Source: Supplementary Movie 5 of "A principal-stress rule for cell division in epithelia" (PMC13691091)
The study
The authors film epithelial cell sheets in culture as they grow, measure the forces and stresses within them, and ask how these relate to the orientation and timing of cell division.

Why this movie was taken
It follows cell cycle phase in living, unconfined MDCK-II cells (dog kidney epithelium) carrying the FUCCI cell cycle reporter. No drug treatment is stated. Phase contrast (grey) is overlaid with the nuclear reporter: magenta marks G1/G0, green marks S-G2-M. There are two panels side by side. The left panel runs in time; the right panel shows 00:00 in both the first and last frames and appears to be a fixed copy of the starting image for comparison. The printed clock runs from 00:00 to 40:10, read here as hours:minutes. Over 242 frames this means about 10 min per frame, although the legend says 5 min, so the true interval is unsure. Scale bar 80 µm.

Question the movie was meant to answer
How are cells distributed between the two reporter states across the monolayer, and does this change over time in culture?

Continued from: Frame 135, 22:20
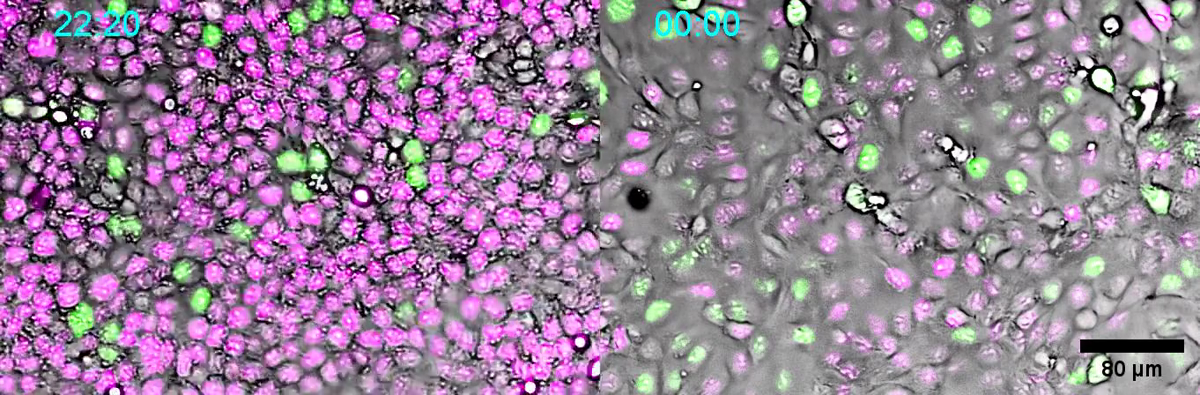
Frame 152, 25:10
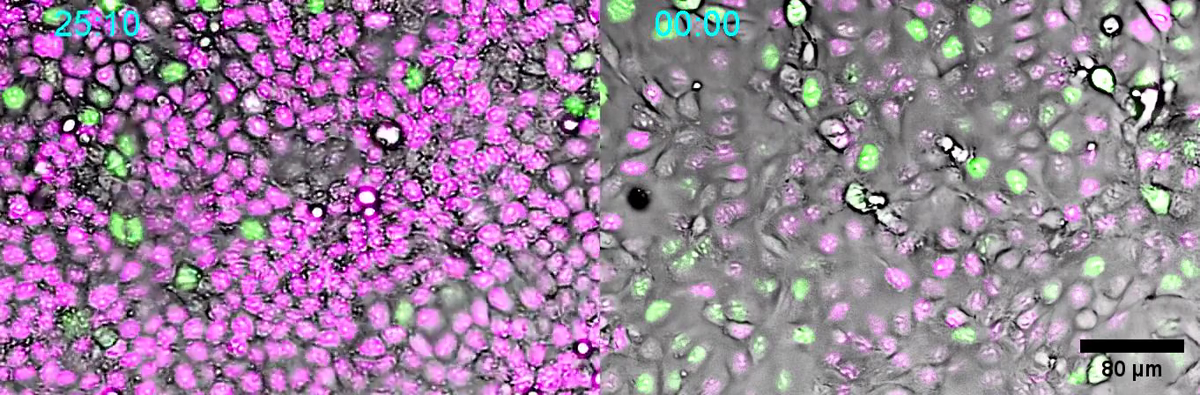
Late S-G2-M cells in the middle of the sheet finally divide, and few new S-phase cells replace them, so the sheet becomes still more strongly G1/G0, with S-G2-M down to about 6% of labelled nuclei. The central trio loses geminin-type probe one cell at a time: one by 22:40-22:50, the next by about 23:00-23:20, and the last, rounded from 23:40, by 24:10. The pair to their right follows, one cell losing label by 23:20 and the other, round at 24:10, by 24:30. APC/C activation at mitotic exit fits this, although old debris hides some daughters.

At 25:10 a pale patch occupies the trio's former place. It probably holds unlabelled early-G1 daughters, so it need not be a low-density gap. Beside the old nest, the newly entered S-phase nucleus stays labelled and is now clearly two-lobed, which suggests two nuclei in one cell. A pale neighbour above appears to gain S-G2-M reporter, so cycling persists locally.

The refractile bodies remain compact, and the G1/G0-labelled one gains a second body beside it, consistent with ongoing death or extrusion. A larger round body shifts far between frames, probably a detached cell drifting above the layer.

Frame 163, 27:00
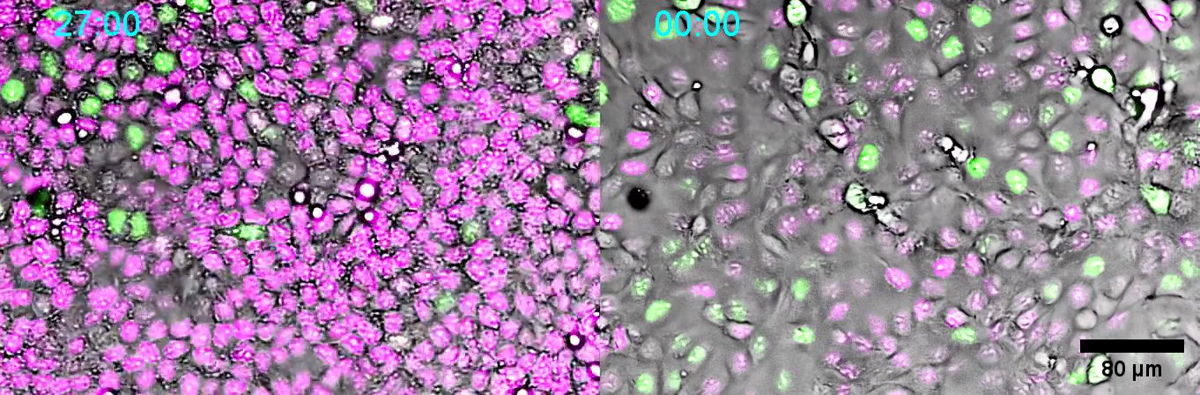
The S-G2-M pool reaches its lowest point here, about 20 nuclei or 5% of those labelled at 26:00, and then begins to refill. Beside the old nest, one labelled cell with a bar across it at 25:10, probably a metaphase plate, gives refractile, unlabelled bodies by 25:30. These have settled into pale, flat nuclei by 25:50, so the sequence was division rather than fragmentation. A second S-G2-M cell below it follows the same course, and one in the upper middle fades from about 25:20 and has lost label by 26:00, though its daughters are unclear.

The new daughters beside the nest are still pale at 27:00, and so is much of the former trio's site, which supports slow Cdt1-type probe recovery in early G1 rather than a gap. In the upper half of the sheet, several pale or mixed nuclei gain S-G2-M reporter from about 26:00, so entry is picking up again. The two-lobed S-G2-M nucleus below the nest keeps its label and separates into two adjacent nuclei, as expected of one binucleate cell in a long S-G2.

Bright, G1/G0-labelled round bodies appear at new places between frames, probably shed cells drifting over the layer. Where and why they detached is not visible, so they do not prove crowding-driven extrusion.

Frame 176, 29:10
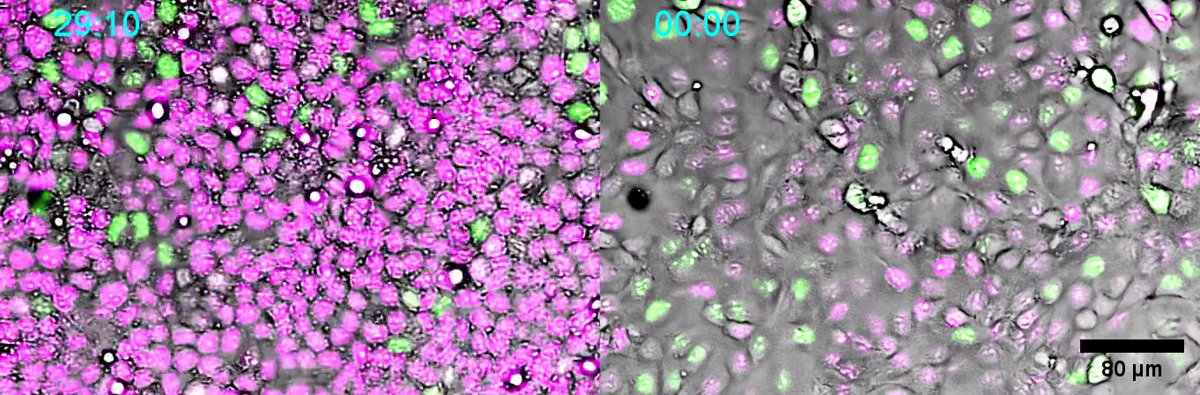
G1/G0 cells are again entering S phase faster than cells leave through mitosis, so the sheet's high density has not imposed a uniform arrest. S-G2-M nuclei rise from the low of about 20 to about 31, still only 8% of those labelled. Toward the near edge, one mixed nucleus is weakly S-G2-M by 27:40 and somewhat stronger by 28:50, while a neighbour above follows more slowly. Below the binucleate cell at the old nest, another mixed nucleus becomes S-G2-M by 28:30, and a few more brighten above the sheet's middle. This gradual change fits geminin-type probe building up as Cdt1-type probe is destroyed. Some may be daughters of the early divisions starting a second cycle, but their lineage was not traced.

Exit is faster for each cell: an elongated S-G2-M cell right of the pair loses its label by 27:20, leaving granular, then flat, pale cytoplasm. Mitotic exit is likely, though its daughters are unclear. The fall in S-G2-M cells has therefore reversed, although G1/G0 still dominates. Compact refractile bodies are also multiplying over the layer, so cells are being shed as well as born.

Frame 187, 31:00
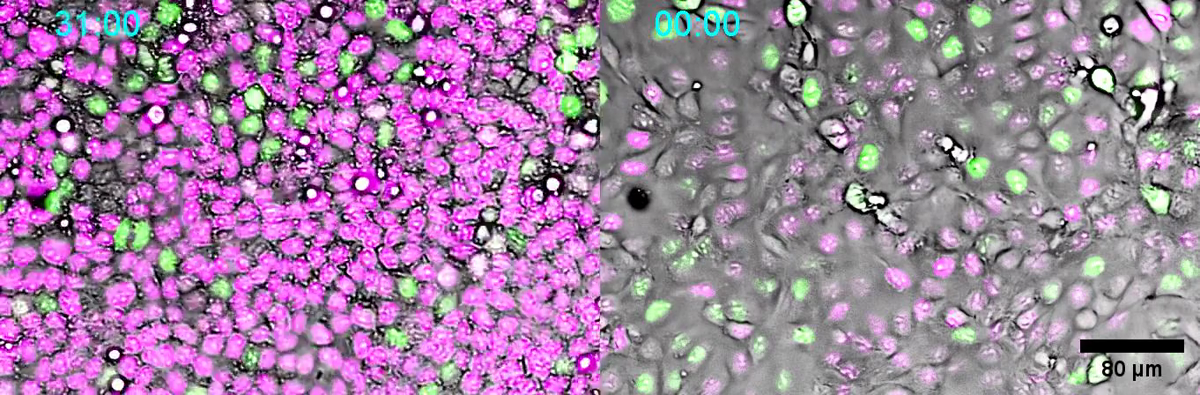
A second, smaller wave of S-phase entry is building, so the G1/G0-dominated sheet keeps cycling rather than shutting down. S-G2-M nuclei climb from about 31 to 46, roughly double the low point at 26:00 but still only a ninth of those labelled. Two faint nuclei bordering the dark body, beside the old nest, strengthen steadily and are clearly S-G2-M by 31:00. More S-G2-M nuclei also appear above the sheet's middle, consistent with geminin-type probe accumulating there.

Exit runs faster in each cell. Above the pale nest, an S-G2-M cell becomes bright and refractile by 29:50. It gives small unlabelled bodies by 30:20, which flatten by 31:00, as expected of APC/C activation and division. Near the upper edge, one S-G2-M cell rounds by 30:40 and leaves pale bodies by 31:00, while a neighbour rounds and still holds some label. Toward the opposite side, another rounded cell ends among refractile pieces, so division or death remains open.

The binucleate cell below the nest has now been in S-G2-M for about ten hours. The nest stays pale, so slow probe recovery alone may not explain it; low expression or defocus could contribute.

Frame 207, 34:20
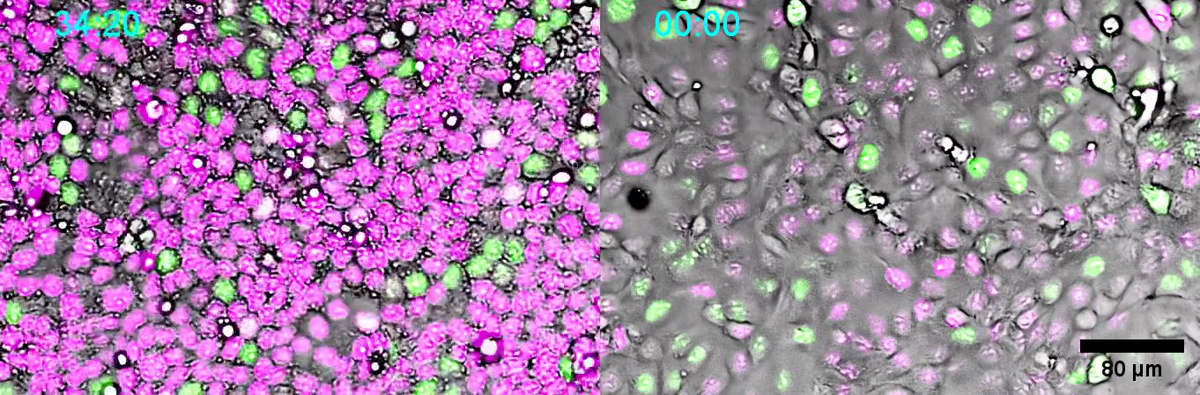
The binucleate cell below the old nest enters mitosis as a single cell, after about 13 hours in S-G2-M. Its two nuclei draw together by 32:10, form one large labelled mass by 32:40 and stay so until it rounds at 33:50-34:10. At 34:20 at least three refractile, unlabelled bodies replace it. Shared nuclear envelope breakdown followed by APC/C activation fits this, though the merged stage lasts over an hour, much longer than mitosis in ordinary neighbours, so the nuclei may first have only abutted or the spindle may have been slow to form. More than two bodies suggests multipolar division, a known outcome for binucleate cells [PMC5355243], though death remains possible.

Ordinary division continues: above the nest, a rounded S-G2-M cell gives two unlabelled bodies by 32:40 that flatten by 33:10. The cell touching the dark body also loses its label by 32:10, but its daughters are unclear.

G1/G0 cells still enter S phase. A pale nucleus near the nest stays mixed for two hours or more before becoming S-G2-M, much like the slower early transitions. Several mixed nuclei toward the opposite side form a new S-G2-M group. The second S-G2-M wave crests around 33:20, at about one labelled nucleus in nine.

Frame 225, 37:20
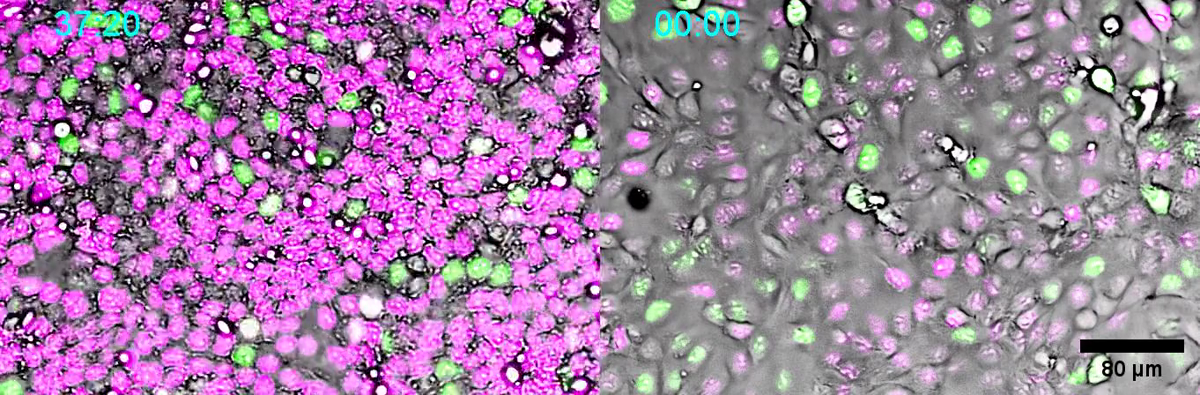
Cells leaving mitosis now outpace those entering S phase, so the second S-G2-M wave is draining inside this dense, G1/G0-dominated sheet: counted S-G2-M nuclei fall from about 47 to 37. In the middle, two mixed nuclei take about two and a half to three hours to become mainly S-G2-M, and a third is still mixed after three. Some early cells were also mixed for two hours or more, so the overlap varies widely between cells and has not clearly lengthened. Crowding could slow S-phase commitment, but cells long in G1 may simply carry more Cdt1-type probe to destroy.

Exit remains abrupt. Above the middle, two stacked S-G2-M cells keep their label until 36:50; the upper has lost it by 37:00 and the lower by 37:20, leaving refractile, unlabelled bodies. To their right, another rounds at 36:20 and is small pale bodies by 36:50. The new S-G2-M group also loses members one by one, consistent with staggered APC/C activation.

The bodies left by the binucleate cell flatten into pale cells by about 35:10 without lasting debris, which favours a multipolar division over death. Bright round bodies keep changing place and are more numerous, consistent with shed cells drifting above the layer.

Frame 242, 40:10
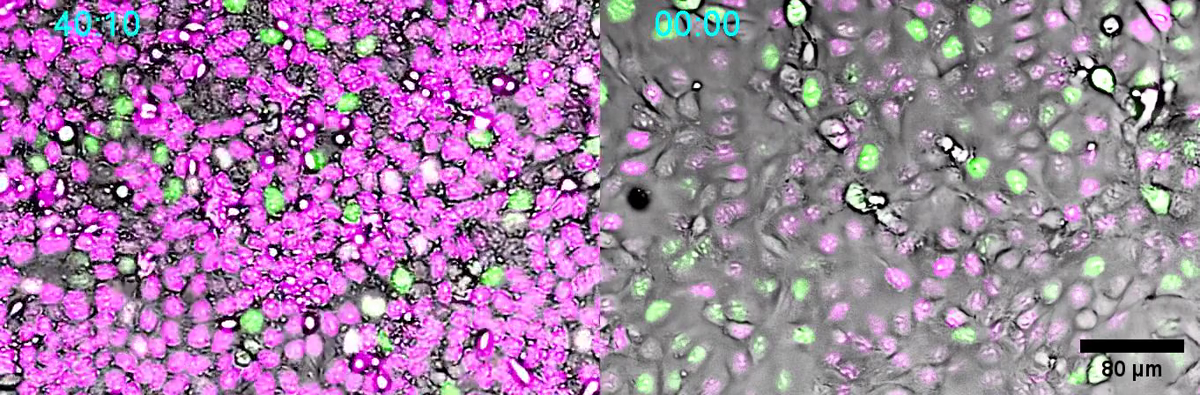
The sheet ends dense and strongly G1/G0-dominated, yet it still cycles: S-phase entry and mitosis continue within a few cell widths of each other. In the upper left of the sheet, at least three pale or mixed nuclei gain clear S-G2-M reporter between 38:20 and 39:40, two within about an hour and a half.

Exit stays abrupt. Two S-G2-M cells round and lose label one after the other, by about 38:30 and 39:00. Another, beside a persistent refractile body, swells by 39:10, is broken up at 39:40 and has almost no label by 40:10. Mitosis is likely, though debris hides its daughters.

Compared with 00:00, labelled nuclei have about doubled, from roughly 180 to 380, and the S-G2-M share has fallen from 31% to about 9%. That labelled number has hardly changed since about 23:00 although divisions continued, while compact refractile bodies have multiplied about fourfold since 26:00. Cell loss is therefore probably balancing division, though low division, pale early-G1 cells and overlapping nuclei may hide some growth. Density-dependent slowing of G1 exit would explain the late state, but early division waves also produced many G1 daughters, and this movie measures no stress.

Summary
MDCK-II cells form a coupled sheet in which each nucleus reports its own phase: Cdt1-type probe is destroyed around S phase, and geminin-type probe builds until APC/C removes it at mitotic exit. At 00:00 the sheet was confluent, with G1/G0 nuclei in the majority (about 69% of labelled nuclei) and S-G2-M nuclei scattered among them. Over the next eight hours many cells entered S phase, so around 08:00 S-G2-M nuclei slightly outnumbered labelled G1/G0 nuclei and were partly clustered. From about 07:00 to 18:00 these cells divided in staggered bursts, each losing label within tens of minutes and leaving pale daughters that rebuilt G1/G0 reporter over hours. S-G2-M fell to about 11% by 18:20 and to a low of about 5% at 26:00, with nuclei closely packed. A second, smaller wave then doubled the S-G2-M pool to about 11-12% around 31:00-36:00, before it sank to about 9% at 40:10. Labelled nuclei about doubled by 23:00 and then levelled off near 380. Extrusion-like rosettes appeared from 17:10, and compact refractile bodies multiplied after 26:00, so cell loss probably came to balance the remaining division.

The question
The movie answers this clearly for one field. The two states are intermingled throughout, but S-G2-M cells have more S-G2-M neighbours than random mixing would give: only slightly early, and about two to three times as many around 22:00-27:00, when few remain. There are local clusters but no lasting phase domains. The balance changes with time and is not a steady decline: S-G2-M is 31% of labelled nuclei at 00:00, 55% at 08:00, 11% at 18:20, 5% at 26:00, 11-12% at 31:00-36:00 and 9% at 40:10. These are approximate, because contrast and focus change and pale early-G1 cells are not counted. FUCCI does not separate G1 from G0. The late state fits density-dependent slowing of G1 exit, as in the dense cores of other MDCK sheets [PMC7498264], but nutrient depletion or accumulated G1 daughters could contribute, and stress is not measured. The second wave shows that crowding had not imposed a complete arrest. The uncertain frame interval affects absolute rates, not order.

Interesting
First, S-phase entry came in two waves, with S-G2-M crests about 25 hours apart, and mitoses followed in local bursts. Cells may have been partly synchronised by plating or feeding, so that the second wave is their daughters' next cycle, damped by crowding; clusters may share ancestry or mechanics. The waves are clear; their cause is unknown. Lineage tracking, varied feeding times and stress maps would separate these.

Second, two cells near the dark body show how this sheet may gain and scatter extra genomes. One large nucleus went from G1 into S-G2-M at about 04:00, lost geminin-type probe over 12:30-13:10 without rounding or dividing, and regained G1/G0 reporter, which fits mitotic slippage or an endocycle. A second, binucleate cell entered S phase at about 21:00, merged its nuclei by 32:40 and gave at least three bodies at 34:20 that flattened into pale cells, suggesting multipolar division. I am confident of the first reporter sequence and of the missing division, moderately sure of the second outcome. Failed cytokinesis could have made the binucleate cell, but its origin was not seen. Histone, membrane and centrosome markers and DNA content would test both.

Third, labelled nuclei levelled off while divisions continued and refractile bodies accumulated, which would fit crowding-driven extrusion as known in MDCK-II layers [PMC12571905]. Only a few detachments were seen directly, and drifting bodies may come from elsewhere. A death marker and total nuclear counts would test whether loss matches birth.

